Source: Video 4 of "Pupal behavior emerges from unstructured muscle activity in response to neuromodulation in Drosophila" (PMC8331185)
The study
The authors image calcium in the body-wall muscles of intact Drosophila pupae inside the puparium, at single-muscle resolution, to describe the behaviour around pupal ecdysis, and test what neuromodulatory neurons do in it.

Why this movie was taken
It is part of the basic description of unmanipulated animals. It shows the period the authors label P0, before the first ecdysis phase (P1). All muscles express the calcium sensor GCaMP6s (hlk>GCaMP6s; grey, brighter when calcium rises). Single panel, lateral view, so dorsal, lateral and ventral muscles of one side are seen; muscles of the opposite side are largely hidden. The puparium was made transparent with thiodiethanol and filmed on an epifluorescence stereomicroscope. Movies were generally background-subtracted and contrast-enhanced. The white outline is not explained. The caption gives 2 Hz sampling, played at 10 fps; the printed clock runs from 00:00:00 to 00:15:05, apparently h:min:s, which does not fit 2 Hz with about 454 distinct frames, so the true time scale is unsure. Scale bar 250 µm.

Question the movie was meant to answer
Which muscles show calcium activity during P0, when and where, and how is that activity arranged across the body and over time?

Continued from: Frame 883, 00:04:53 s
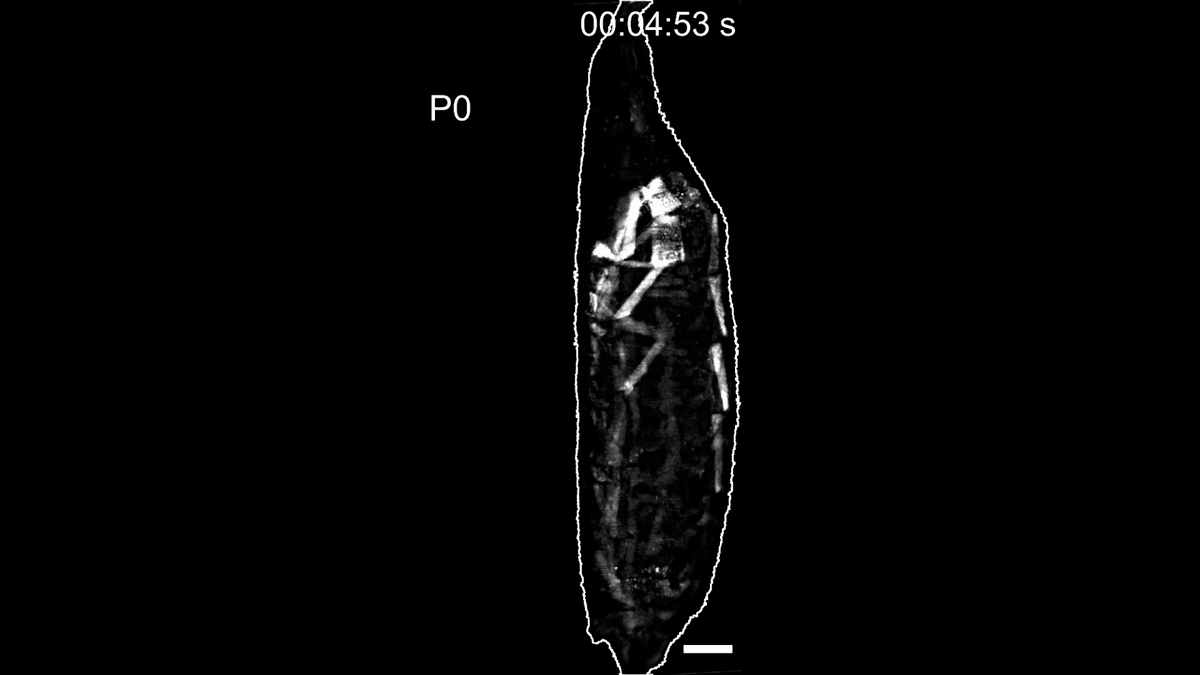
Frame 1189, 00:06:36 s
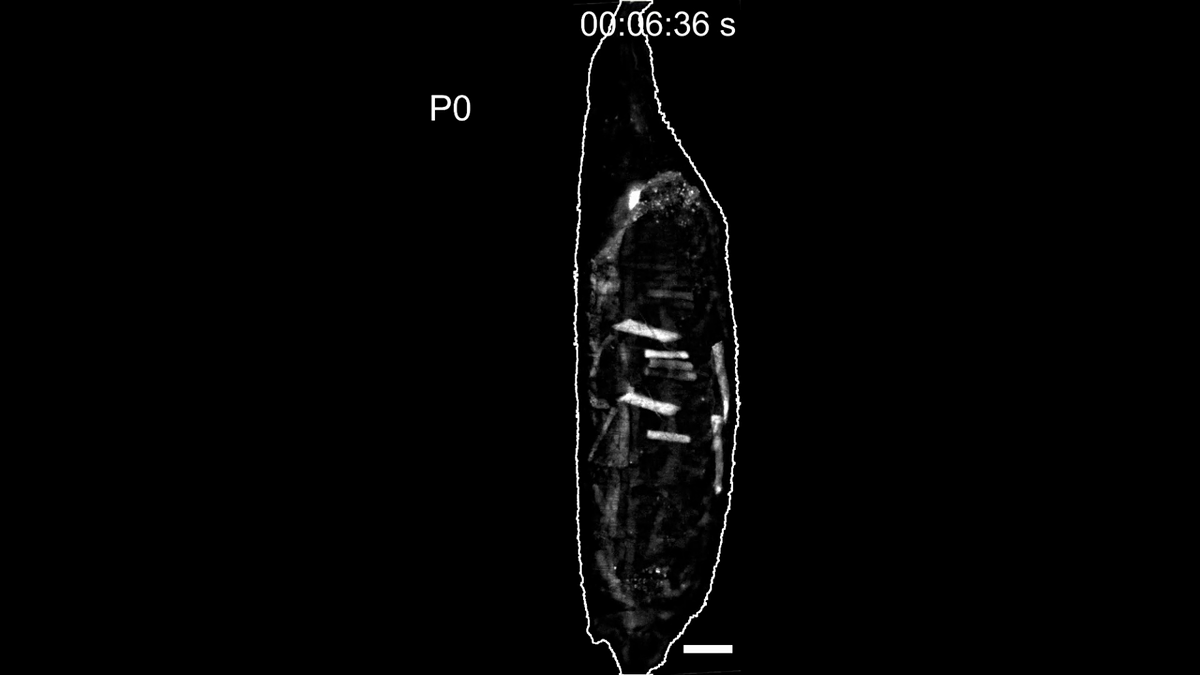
The muscles rest after the wave, then fire a second burst, a spell of single-fibre activity, a local front event and the start of a third burst. The foremost plates return to baseline by about 5:07. At 5:30 three anterior to mid-body segments activate transverse and slanted fibres almost together; they switch off from rear to front by about 5:38, the foremost sets and two dorsal-flank longitudinal fibres lasting longest. The steep lateral oblique fibres do not follow, so the transverse-then-oblique order is not obligatory. A broad dorsal-flank oblique fibre fires last (5:40).

The compact anterior muscle and a posterior spot then light (5:45), and two chain fibres fire one after the other without their neighbours (6:01–6:05). From 6:22 an arched front fibre, the front plate, thick front fibres and one mid-body oblique fibre are active with the lateral sets nearly silent, so the front pools fire without a wave.

The burst at 6:36 pairs transverse with slanted fibres unevenly: the anterior segment's slanted fibre is strong while its transverse fibres are faint, the middle trio has one bright member, and the rear segment lights one transverse fibre. Probably motor neurons differ in threshold or delay. The rearmost longitudinal fibre was already active by 6:32, so fibre groups overlap rather than strictly alternate.

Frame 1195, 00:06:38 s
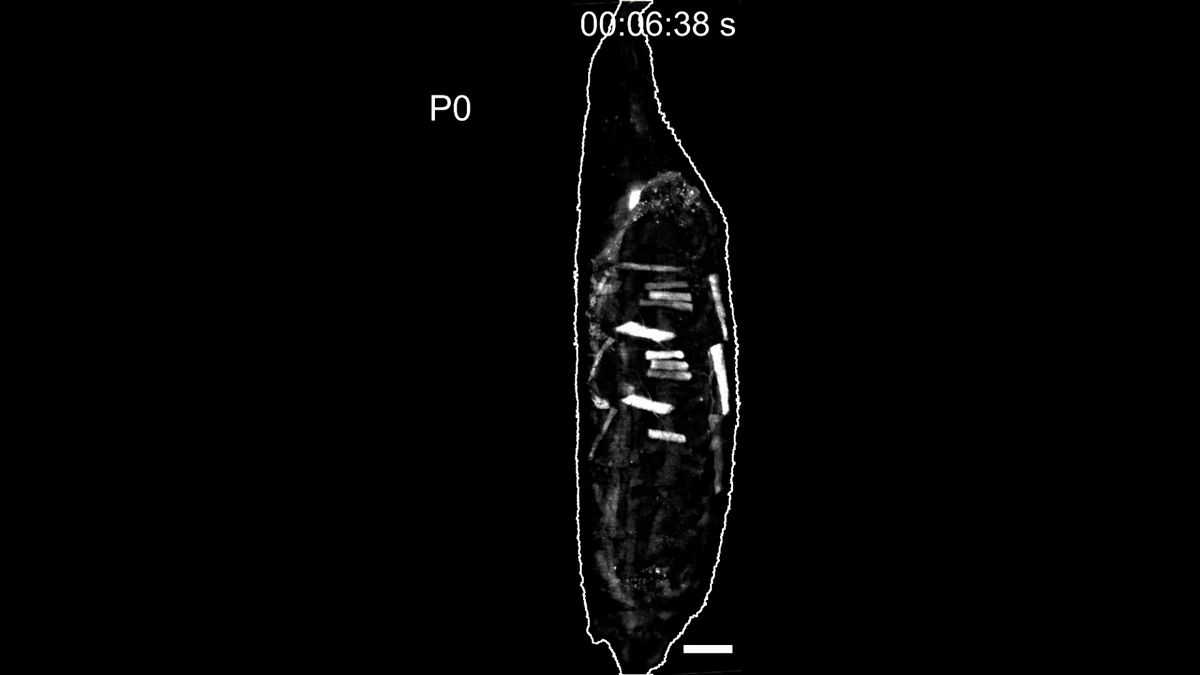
The burst fills in and spreads forward within about 2 s on the clock. The anterior segment's transverse trio goes from faint to clearly active, with its middle fibre leading, and a long transverse fibre ahead of it switches on. The two dimmer fibres of the middle trio also rise, so part of the unevenness at 6:36 was delay rather than failed recruitment. The rear segment still activates only one transverse fibre, so its neighbours were probably not driven to threshold.

Both slanted fibres brighten and shorten, as do the middle and rear transverse fibres, consistent with calcium-triggered contraction squeezing the girth.

The opposite-flank longitudinal fibres progress forward too: the rear one dims, the middle one saturates and thickens, and the next one forward lights. The rear longitudinal fibre fades while the transverse fibre at its level stays bright, so longitudinal activity does not always outlast transverse activity. Probably the central circuit drives these pools in parallel forward sequences with variable offsets.

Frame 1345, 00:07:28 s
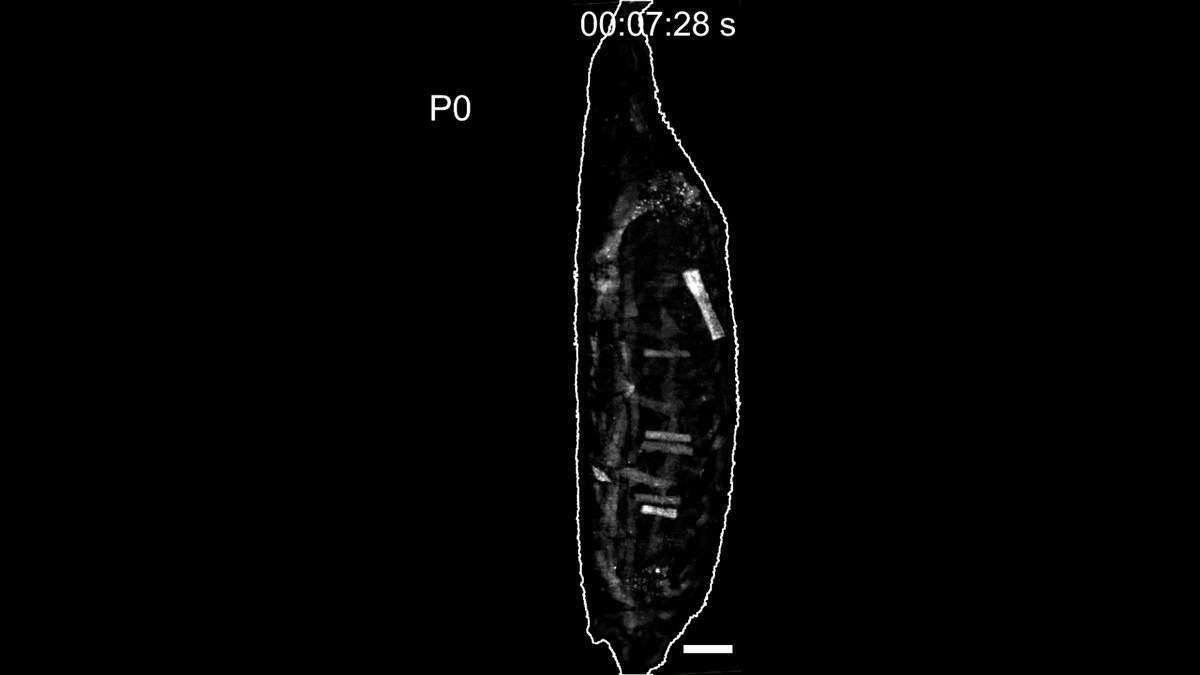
The muscles finish the wave at the front of the body, rest, then start another burst from farther back. By 6:46 the bright transverse and slanted fibres are near baseline, while steeply oblique fibres are lit in two anterior segments, with a dimmer transverse set beside the foremost. This again places oblique activity after transverse activity. By 6:55 only the front tissue is strongly active, and by 7:11 almost everything is quiet, so this pause is roughly 20–30 s on the clock.

Isolated anterior fibres flicker at 7:20. At 7:28 two posterior segments each light a pair of transverse fibres, with a weak slanted fibre between the pairs and one transverse fibre farther forward. The brightest, rearmost fibre looks shorter than its dimmer neighbour, suggesting contraction has begun there first. Shared central drive is probably recruiting these pools, so where a burst begins varies. A strong longitudinal fibre near the front on the opposite flank has no active neighbours, and may be firing independently.

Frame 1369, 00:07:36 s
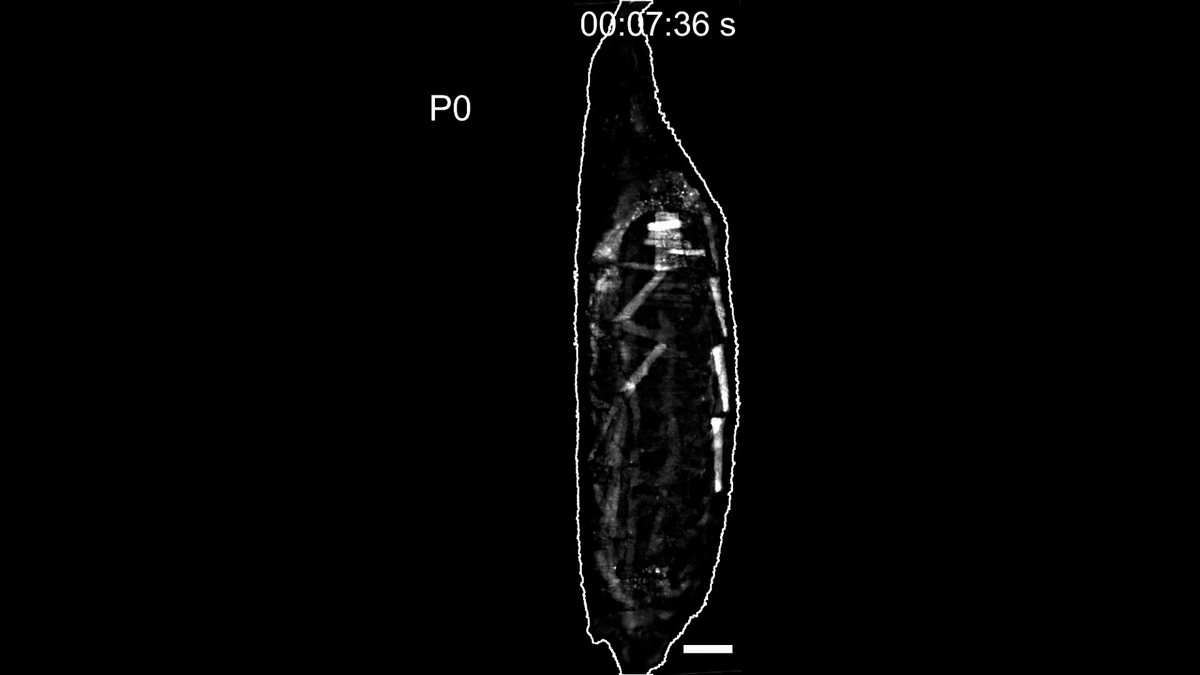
The new burst becomes a full forward wave and reaches the front within about 8 s on the clock. By 7:30 four segments have active transverse fibres and three have saturated slanted partners. The rear pairs, shortened at that moment, dim and lengthen by 7:31, the mid-body trio follows by 7:33 and the anterior trio by 7:35, just as the foremost short fibres and plate ignite.

Within segments the order repeats: the mid-body oblique fibre rises as its transverse trio fades, peaks at 7:33, and its forward homologue follows by 7:35. Such reproducibility argues for one central circuit with built-in delays.

The opposite-flank longitudinal fibres behave differently: three light almost together around 7:31 and stay bright for several seconds, so the forward sequence I proposed for this group at 6:38 is not obligatory. Probably they receive broader, longer drive, shortening that side after the squeeze. The lone anterior longitudinal fibre seen at 7:28 dims as its neighbours ignite, supporting independent firing.

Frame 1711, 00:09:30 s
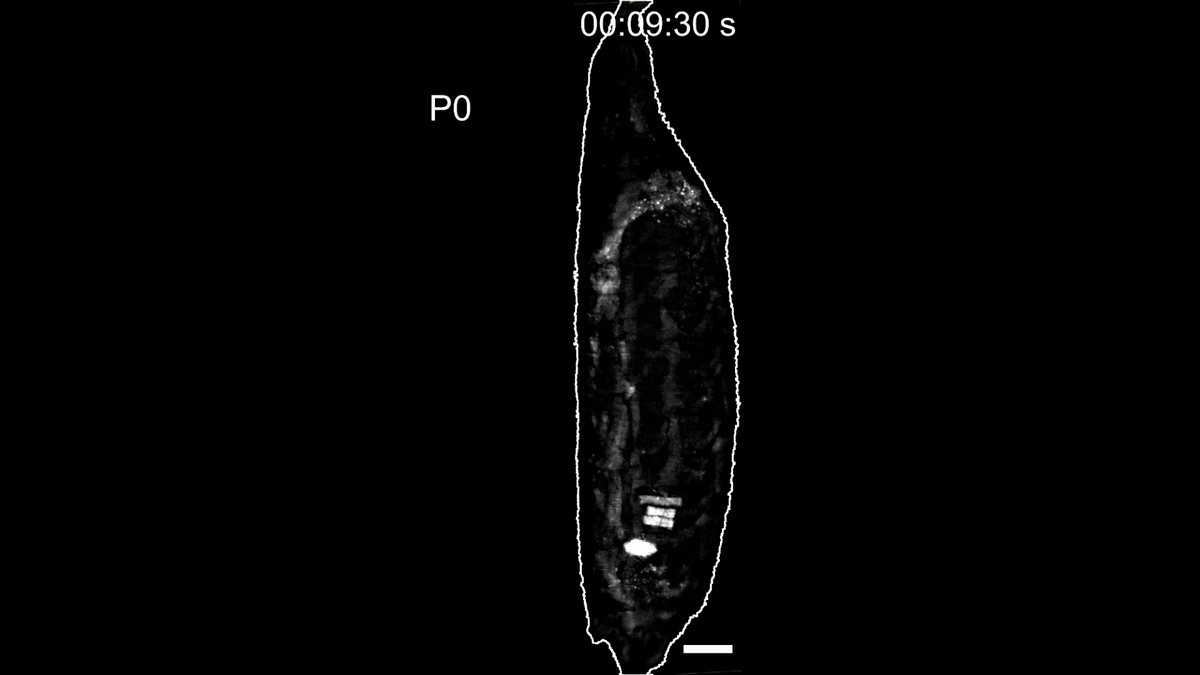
The muscles return to scattered firing, produce one large burst that starts anteriorly, fall silent, then activate near the tail. Single fibres or small groups first take turns: fibres at the tail and at the front of the dim-chain flank (7:45–7:53), the front plate (8:03), the compact anterior muscle, and dorsal-flank oblique fibres (8:30). Separate motor neurons probably drive them.

At 8:48–8:53 front transverse fibres are followed by two broad dorsal-flank oblique fibres and an anterior transverse pair. Lateral sets of the segments behind are then recruited in turn, reaching four segments by 8:58, so this onset runs backward over about 4 s. Switch-off runs the other way, the rear sets fading by about 9:01 and the thin front slanted fibre by 9:07. As the transverse fibres dim, an anterior oblique fibre saturates (9:00) and its foremost homologue follows (9:03–9:05), while three dorsal-flank longitudinal fibres outlast them. Thus the lateral oblique group still comes late when the burst starts from the opposite end, suggesting that order within a segment and direction between segments are set separately.

After near silence from 9:17, one posterior segment activates a transverse trio by 9:30, with a saturated, squat fibre behind it, probably a contracted slanted fibre. Forward spread is not yet visible.

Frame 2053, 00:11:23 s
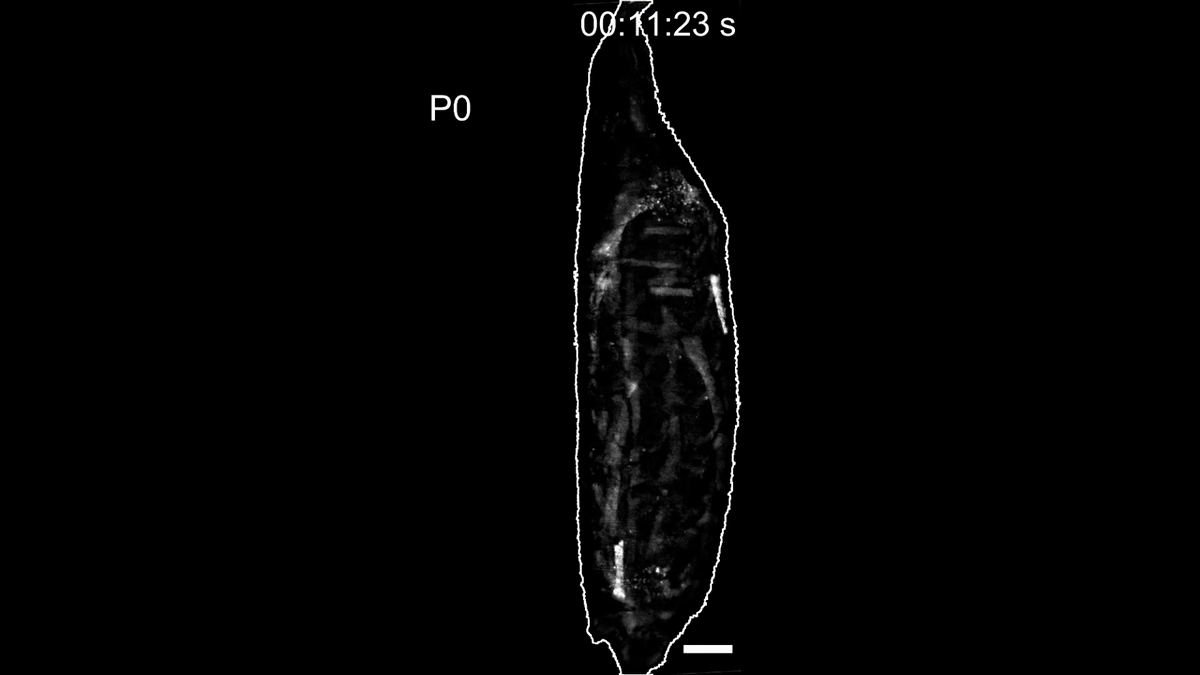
The tail activation becomes a slow forward wave, followed by two small regional bursts. From 9:30 the posterior trio and squat fibre stay saturated for several seconds while slanted fibres ahead join one by one, at about 9:33, 9:35, 9:38 and 9:40, and a front transverse trio fires at 9:42–9:45. The crossing takes roughly 14 s, against under 10 s for the wave at 4:45. Transverse sets of the segments between hardly respond, apart from one mid-to-posterior pair, and the lateral oblique fibres stay dark, so the slanted fibres carry most of this wave. The front plate fired from 9:32, well before the wave arrived, probably under separate drive.

Two chain fibres then fire in turn (9:53–10:03). After near silence, the front plates and dorsal-flank fibres light without a lateral phase (10:17–10:30). At 10:40 two mid-body segments activate transverse fibres and one slanted fibre together, and the activity ends by 10:48 without spreading.

Front muscles and a chain fibre fire at 11:02–11:10. A small burst follows at 11:17–11:20 in anterior transverse and slanted fibres; at 11:23 these are already fading, while a dorsal-flank longitudinal fibre stays bright and a lone posterior longitudinal fibre lights, probably independently. Bursts can therefore stay local as well as travel.

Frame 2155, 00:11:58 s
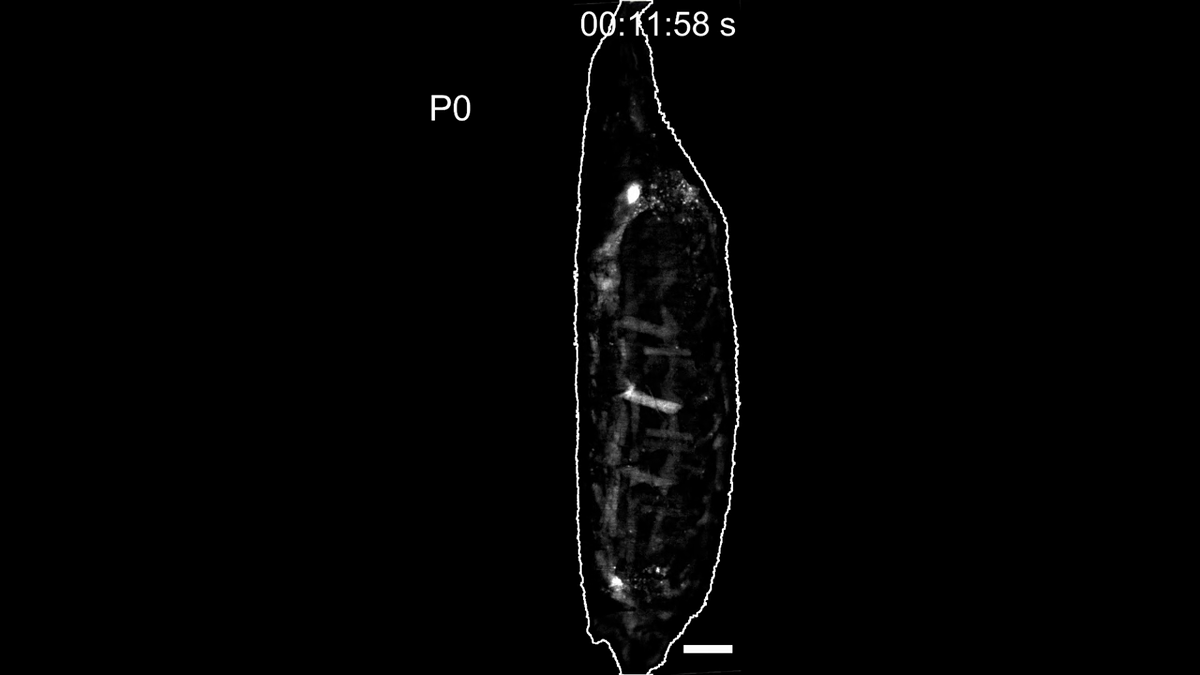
The small anterior burst dies away: by 11:27 its transverse fibres are near baseline and only a broad mid-body oblique fibre and one posterior longitudinal fibre stay lit. At 11:32–11:35 one longitudinal fibre of the dim chain fires without its homologues, probably driven by its own motor neuron.

The front muscles then activate as a local group. The arched fibre lights by 11:38, the foremost plate and one transverse fibre by 11:42, and more front transverse fibres by 11:45; all fade by 11:50. The segments behind stay nearly silent throughout, so this favours separate drive to the anterior pools over the end of a wave.

At 11:58 slanted fibres in three segments rise with weak transverse partners, the middle one strongest, while the compact anterior muscle saturates and a posterior spot lights. This resembles the 3:28–3:30 onset, so another shared burst is probably starting.

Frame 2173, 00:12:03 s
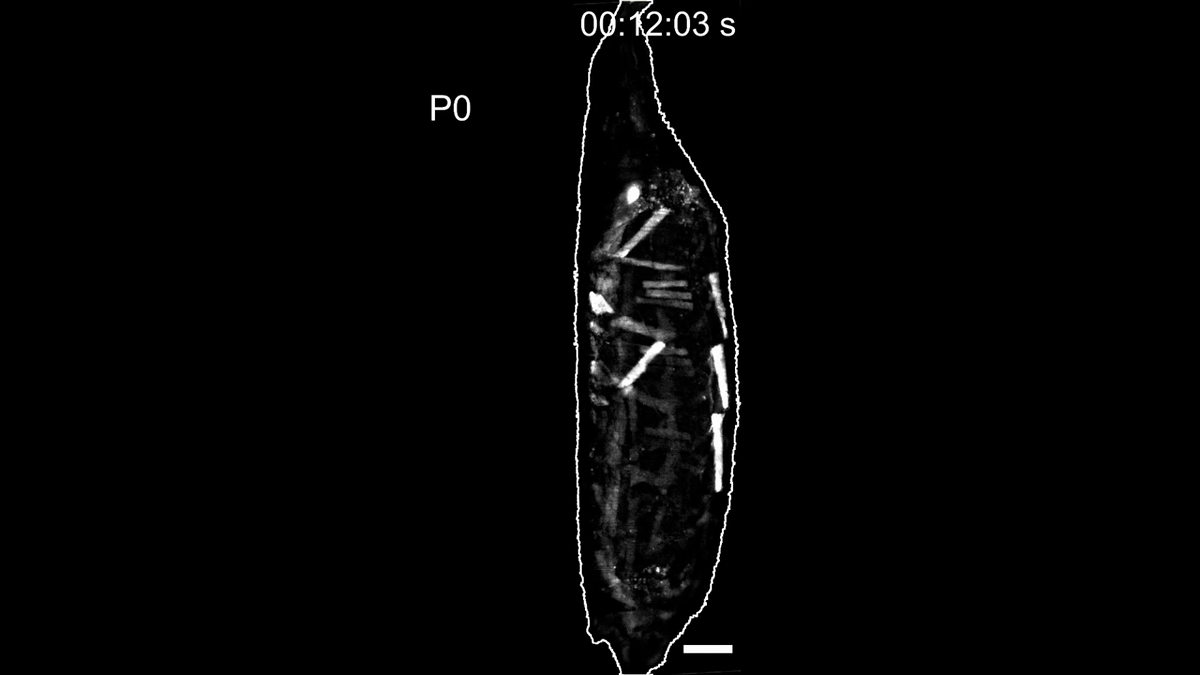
The muscles do launch the shared burst suspected at 11:58, and within about 5 s on the clock it moves from squeezing to oblique and longitudinal fibres. By 12:00 slanted fibres in three segments saturate with their transverse sets; the middle slanted fibre, which led, is shorter than before, consistent with contraction. By 12:01 the rear two slanted fibres dim while the anterior one stays strong, and by 12:03 it fades too. Activation is thus nearly synchronous, whereas switch-off runs forward; the posterior body hardly takes part.

The mid-body oblique fibre saturates as its transverse trio fades, repeating the earlier order. The next oblique fibre to brighten lies ahead of the foremost trio, with none visible in between, so recruitment probably can skip a motor neuron.

On the opposite flank, the middle longitudinal fibre leads, the one behind catches up and the one ahead rises last. All outlast the transverse fibres, supporting longer drive without strict forward order.

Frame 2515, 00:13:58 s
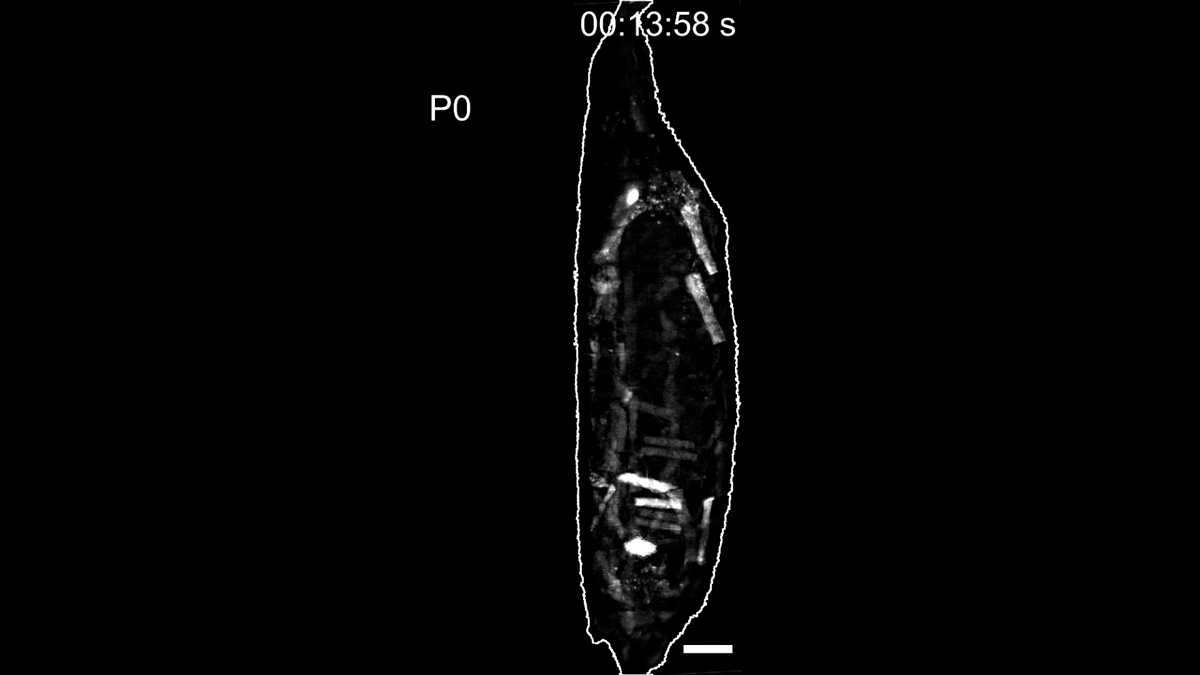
The muscles let the burst die out, pass through local activity, fire another near-synchronous burst, and then activate near the tail. Dorsal-flank fibres light after the burst (12:13–12:23). The foremost plate and a thick front fibre on the dim-chain flank saturate around 12:41, front transverse and longitudinal fibres fire together at 13:01–13:07, and one chain fibre fires alone at 13:17–13:23, as expected if motor pools can be driven separately.

At 13:25 slanted and transverse fibres begin to rise, and by 13:28 lateral sets are active in four segments from the posterior body forward. Most start within about a second of each other, with the foremost transverse set about 2 s later. They switch off from rear to front, an anterior oblique fibre peaks as its transverse set fades (13:30–13:33), and the thin front slanted fibre, the arched fibre and the front plate are active last (13:33–13:40). A common start can therefore still end as forward-moving activity.

From 13:55 the squat posterior fibre fires, and by 13:58 the transverse trio and slanted fibre ahead of it have joined, with faint fibres one segment farther forward, so recruitment is moving forward as it did at 9:30. Two front dorsal-flank fibres were already lit, probably under separate drive.

